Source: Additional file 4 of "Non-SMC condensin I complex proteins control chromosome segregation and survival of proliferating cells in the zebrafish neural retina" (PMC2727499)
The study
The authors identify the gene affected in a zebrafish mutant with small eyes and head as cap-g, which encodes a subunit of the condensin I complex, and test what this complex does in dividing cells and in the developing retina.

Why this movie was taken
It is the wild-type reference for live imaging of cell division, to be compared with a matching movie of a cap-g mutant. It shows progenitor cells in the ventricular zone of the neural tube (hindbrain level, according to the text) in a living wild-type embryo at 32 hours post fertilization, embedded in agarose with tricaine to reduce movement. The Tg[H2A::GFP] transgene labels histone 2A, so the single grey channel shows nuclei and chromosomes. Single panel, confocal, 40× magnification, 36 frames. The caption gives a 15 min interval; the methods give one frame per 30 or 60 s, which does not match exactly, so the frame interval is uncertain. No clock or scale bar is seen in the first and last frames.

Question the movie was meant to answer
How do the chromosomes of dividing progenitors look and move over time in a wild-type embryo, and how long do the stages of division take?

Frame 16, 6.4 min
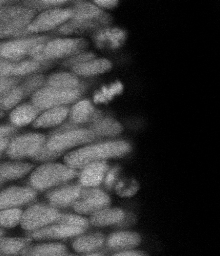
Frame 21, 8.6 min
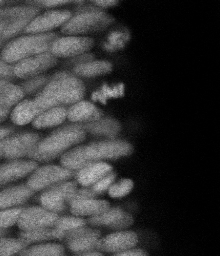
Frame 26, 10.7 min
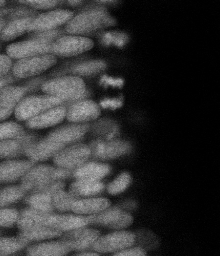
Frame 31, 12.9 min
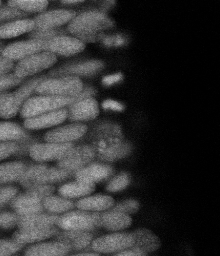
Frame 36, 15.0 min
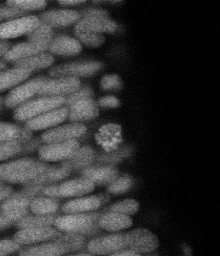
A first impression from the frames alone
Possible steeply oblique division in which the basal nucleus moves away while the apical one stays at the ventricle. Seen: at 6.4-7.7 min the two parallel chromatin bodies are stacked mostly along the apicobasal axis, unlike the first progenitor's sets, which part along the ventricular surface. From about 9 min to the end the basal body enlarges and its centre-to-centre distance from the apical body roughly doubles, while the apical body stays small and at the surface. The first progenitor's sisters draw closer over part of the same period. Established: planar divisions dominate in early vertebrate neuroepithelia, and sisters can differ in nuclear migration and fate. Inference: if these are sisters, this is an oblique or apicobasal division with early divergence in nuclear movement. Earlier notes questioned the pairing but did not consider the axis or the growing separation. The main weakness is that no anaphase was seen and tissue drift changes which nuclei are in focus.

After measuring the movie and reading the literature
Apparent oblique division not shown; neighbours shift too
Two smooth nuclei at the brain's inner surface do lie one behind the other and drift apart, but nearby unrelated nuclei slide the same way by a similar amount, and no division that could have made the two nuclei is seen.

Progenitor nuclei of the neural tube travel along the apicobasal axis and divide at the ventricle. The first reader saw two smooth chromatin bodies there, one behind the other, moving apart, and proposed an oblique division with early divergence of sisters.

Three tests that this needs could not be run: sisterhood, anaphase axis and depth. The movie is one plane with one label, and no anaphase of this pair is seen (0 of 1).

The description is right for this one pair. At frames 17-19 the bodies lie about 17.5 px apart, about 33 degrees from the apicobasal axis; by frames 33-36 they are 45-50 px apart by segmentation or 34 px by optical flow. The basal body enlarges and the apical one does not. The first progenitor's daughters part along the surface and then approach, 29.3 to 19.5 px.

The movement is not particular to the supposed sister. The tissue strip just below the pair shifts basally by 36 px in frames 19-35, against 9 px in frames 1-19, and 2 of 2 distant strips shift 0-2 px. Two further strips agree but overlap with it or with the basal body, so this is one local block. The flow grid and a kymograph show the same band. Against this, the adjacent bright nucleus moves only +5 px and the first progenitor stays in view, so the shift is local. Whether it is z-drift through tilted nuclei, lateral tissue movement or crowding is untested; a moving nucleus could even push its neighbours.

Parentage also fails. The speckled progenitor here is still a full sphere at frame 8 and fades over frames 9-12 without a plate; smooth bodies are present by frame 19. The one progenitor followed in full needed about 23 frames to anaphase, and its daughters stay compact 11-12 frames later. The paper reports 7-12 min, with 0 of 39 wild-type mitoses delayed. One mutant cell shows the same change from speckled sphere through ring and crescent to smooth nucleus.

The bodies may still be sisters of an unseen earlier mitosis: they are parallel and alike in area and brightness. But the adjacent interphase nucleus is as bright, and the bar grows into an ordinary elongated nucleus, so unrelated neighbours explain it about as well.

The passages found in the paper do not treat axis or sister movement; Fig 4B shows two divisions along the surface. Rapid basal exit and unequal sister movement are already documented in zebrafish retina. Nothing new is established.

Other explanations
What the two bodies are (sums to 100%):
(a) An unrelated pair: a tilted interphase nucleus next to a small apical one, 48%. For: the bar grows continuously into an ordinary elongated nucleus; an adjacent interphase nucleus is equally bright (138 against 139 at f20). Against: compact, parallel outlines.
(b) Sisters of an earlier, out-of-plane mitosis, axis unknown, carried apart with the tissue, 40%. For: parallel, similar area (216/231 at f20, 229/250 at f21) and brightness (127/139, 135/135). Against: no anaphase seen.
(c) Sisters of a steeply oblique division with real early divergence, 7%. For: stacking angle; the apical body does not share the shift; newborn nuclei can leave the surface within minutes. Against: the adjacent block shares the shift; the angle was measured after division, in one section, and changes from 34 to -10 deg.
(d) Daughters of the speckled cell, 5%. Against: timing and absence of a plate. For: it was already speckled at f1, so its true start is unknown.
Whole-frame xy drift, saturation, spliced frames: excluded.

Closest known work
Nearest: PMC7538155 (passages opened): in zebrafish retina most daughter nuclei leave the apical surface within minutes of birth; same behaviour as claimed, but tracked in 3D and in retina. PMC7679139 (passages opened): retinal sisters differ in basal soma translocation and this does not set fate; same inequality, sparse labels. PMC12663461 (passages opened): most forebrain progenitors at 24-30 hpf divide along the anteroposterior axis. PMC5356445 (passages opened): non-apical progenitors in zebrafish hindbrain; differs, division away from the surface. PMC2791877 (passages opened): nuclear migration in zebrafish retina. PMC2791883 (passages opened): review citing spindle rotation in zebrafish neuroepithelium (Geldmacher-Voss 2003, not opened). Left as new: nothing established.

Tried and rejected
The first watershed failed and was redone with per-seed thresholds; f16 and f18 outlines remain unreliable. Whole-frame registration showed no drift but averages over local motion, so strips and optical flow were used, with distant strips as negative control and the bar as positive control (-12 px, f19-25). Flow gave the basal body only about -20 px where segmentation gave about -38 px and the block -36 px: the methods disagree on size, not direction. Brightness as a sign of telophase rejected, as the adjacent interphase nucleus is as bright. A 60 s interval rejected: the first progenitor would then take about 23 min to anaphase, outside the paper's 7-12 min.

